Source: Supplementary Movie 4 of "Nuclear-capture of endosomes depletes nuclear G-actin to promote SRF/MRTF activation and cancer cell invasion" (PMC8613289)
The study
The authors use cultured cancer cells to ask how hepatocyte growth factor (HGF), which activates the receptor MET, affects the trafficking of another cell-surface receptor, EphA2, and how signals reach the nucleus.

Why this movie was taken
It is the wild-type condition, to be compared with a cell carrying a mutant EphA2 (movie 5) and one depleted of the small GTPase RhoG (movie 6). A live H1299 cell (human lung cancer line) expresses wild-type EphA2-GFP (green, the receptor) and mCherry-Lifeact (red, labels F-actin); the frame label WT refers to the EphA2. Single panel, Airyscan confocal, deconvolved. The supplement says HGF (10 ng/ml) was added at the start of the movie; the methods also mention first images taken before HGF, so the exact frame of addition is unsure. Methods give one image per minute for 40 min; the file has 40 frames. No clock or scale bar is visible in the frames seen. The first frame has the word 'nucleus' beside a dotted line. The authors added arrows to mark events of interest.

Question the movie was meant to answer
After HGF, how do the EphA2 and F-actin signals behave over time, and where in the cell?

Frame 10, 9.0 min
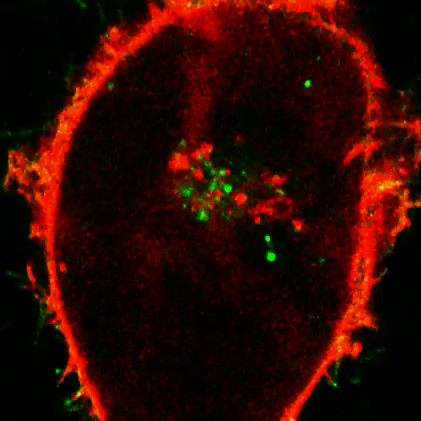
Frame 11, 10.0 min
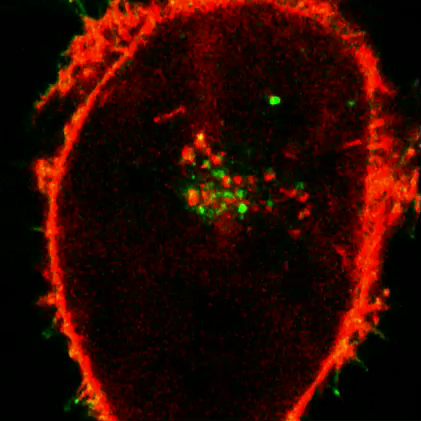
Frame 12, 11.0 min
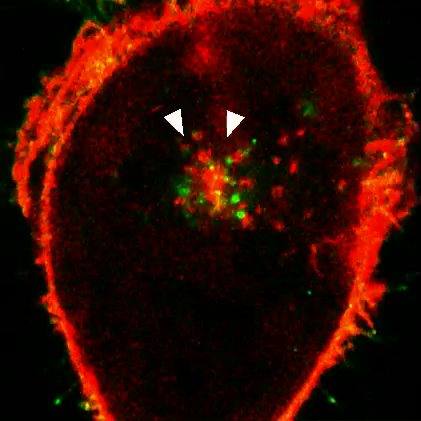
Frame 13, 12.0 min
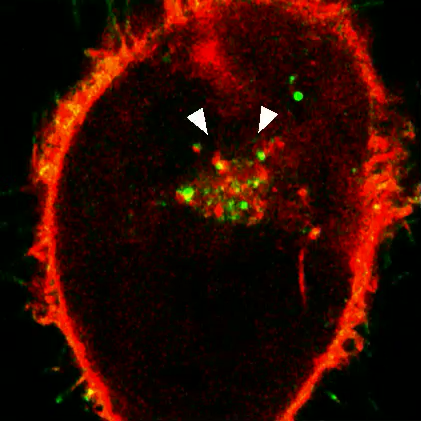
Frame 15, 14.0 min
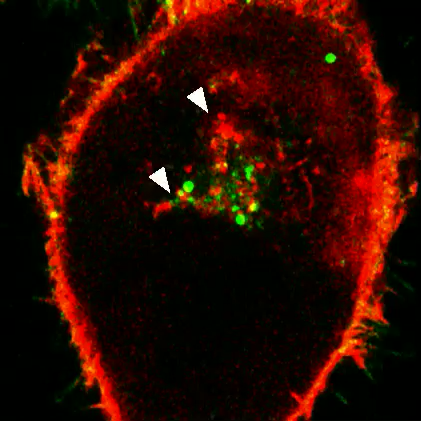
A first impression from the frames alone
One large EphA2 vesicle may travel around the cell edge for almost half an hour without joining the perinuclear cluster. In many frames one conspicuously large, bright EphA2 vesicle lies outside the cluster. Read in sequence, its positions form an arc. It is under the opposite-flank side of the front at 9-15 min, close to the front edge at 16-24 min, and stepping along the inner front shoulder at 27-31 min, then moving back and forth there to about 37 min. The notes treated these as separate sightings and tested only inward versus outward movement, not movement along the edge. If it is one vesicle, it is a long-lived EphA2 compartment kept at the edge, mostly without Lifeact (15 min is an exception). It could be a recycling or storage compartment, or a macropinosome-derived body carried along peripheral microtubules. Identity is inferred. It is missing or blurred in several frames, a second bright vesicle is sometimes present, and cell movement or drift adds displacement.

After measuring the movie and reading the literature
A large EphA2 vesicle may circle the cell
In the one normal-receptor lung cancer cell filmed this way, a large bubble carrying the receptor EphA2 probably drifts slowly around the outer part of the cell for about 20 minutes, but it is out of sight in 9 of those 22 frames and may later touch the cluster beside the nucleus.

Two limits come first. Whether this is one vesicle cannot be settled from one confocal plane per minute, and no marker tests which compartment it is or what moves it. The count is one possible vesicle in one cell.

The source paper describes EphA2 endosomes moving inward to be captured at the nucleus after HGF. The first reader proposed that one large vesicle instead travels round the edge for nearly half an hour without joining the cluster. Large round EphA2 bodies are indeed present outside the cluster in 18 of 29 frames between 11 and 39. Between frames 11 and 32 (13 of 22 frames) their angle around the cluster moves from about 50 to 170 degrees while the cluster stays nearly still. An automatic choice of the largest isolated body finds the same frames and an order far from shuffled (p=0.0002), and no frame has two of that size. One slow endosome is the best reading of that stretch, at about 60%.

Several measurements cut against it. The order weakens as smaller bodies are admitted and disappears at the lowest size cut (p=0.27), and second bodies then become common: frame 38 has two of nearly equal size. Different vesicles lingering in shifting regions would also look ordered. After frame 31 there is no order at all (p=0.97), so the full span is not supported. At frame 33 the edge is empty and the largest body of the later movie sits on the cluster flank for one frame, so 'without joining' cannot stand. The path is also not tightly along the edge: its median position is 78% of the way out. Its start at frame 10 is ambiguous.

Lifeact in the body is close to its surroundings; the 15-min exception lies in a diffuse actin patch. Late red dimming weakens this.

The same tracking found no comparable path in either of the two related movies: the NLS2 cell has no isolated large body, and the siRhoG cell has several without clear order in the matching window, although its whole-movie test gives p=0.007. These are different genotypes, one cell each. Movies 1-3 showed no arc in sampled frames; movies 2 and 3 do show small peripheral bodies that look nearly still in the frames sampled.

The paper's text, Figs 2 and 6 and Supplementary Fig. 5 show juxtanuclear clusters and centripetal travel, not this path. EphA2 recycling, outward Met/Rab4 movement and peripheral tethering of endosomes are known. What remains is a single, incomplete case of familiar endosome behaviour, of modest interest.

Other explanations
1. Several large vesicles, each lingering in a slowly shifting region. FOR: gaps, bodies elsewhere in frames 10 and 23, second bodies in 34 and 38; shuffling cannot exclude it. AGAINST: none of 29 frames has two of area >=70. About 0.4 for 11-32; about 0.65 for the full span.
2. Round trip to the cluster at frame 33. FOR: edge body vanishes while a large body appears on the cluster flank for one frame, then one is at (142,108). AGAINST: two steps of about 100 px versus 43 px from 32 to 34; 14.3 vs 11.6 px. About 0.4.
3. Drift or cell rotation. AGAINST: cluster SD 9 x 14 px while the body moves over 200 px. About 0.03; rotation of the cytoplasm was not separately measured.
4. Unrelated spots in random order. Disfavoured for large bodies in 11-32 (p=0.0002), not for 31-39 (p=0.97) nor when small bodies are included (p=0.27).
5. Debris, autofluorescence or swallowed material. Not testable: no untransfected control. About 0.1.
Rivals overlap and do not sum to one.

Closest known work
Nearest opened: PMC4560775 (passages): EphA2 recycles between membrane and Rab11 pericentriolar endosome; ligand sends it to late endosomes. Same receptor; no single-vesicle tangential track in passages read.
PMC6519375 (opened, passages): HGF-driven Met/Rab4 vesicles tracked, outward movement, 'relatively stationary' cargo near the periphery; Met, inward/outward only.
PMC2533098 (opened, passages): myosin-Vb dynamic tether; large peripheral endosomes on overexpression, 'meandering within the peripheral actin network' allowed; transferrin, HeLa.
Not opened: PMC12227070 (Rab25 peripheral endosomes and actin), PMC3908945 (enlarged lysosomes).
Left as new: one possible edge-parallel, roughly 20-min path of an EphA2 vesicle after HGF, in one cell.

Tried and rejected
Interior mask leaked; replaced by ray casting, where several rays end at the crop border. First shuffle test used curated positions; repeated automatically with four size thresholds in three movies, which kept the result for large bodies and lost it at >=25. A Poisson estimate that two large bodies should coincide (p about 0.0006) assumes independent frames and a size cut, so it is weak. The Spearman value (0.93) treats frames as independent, so its p-value is not used. Lifeact coat at 15 min rejected as a diffuse patch. Lifeact dims late, so late lack of red is weak evidence.

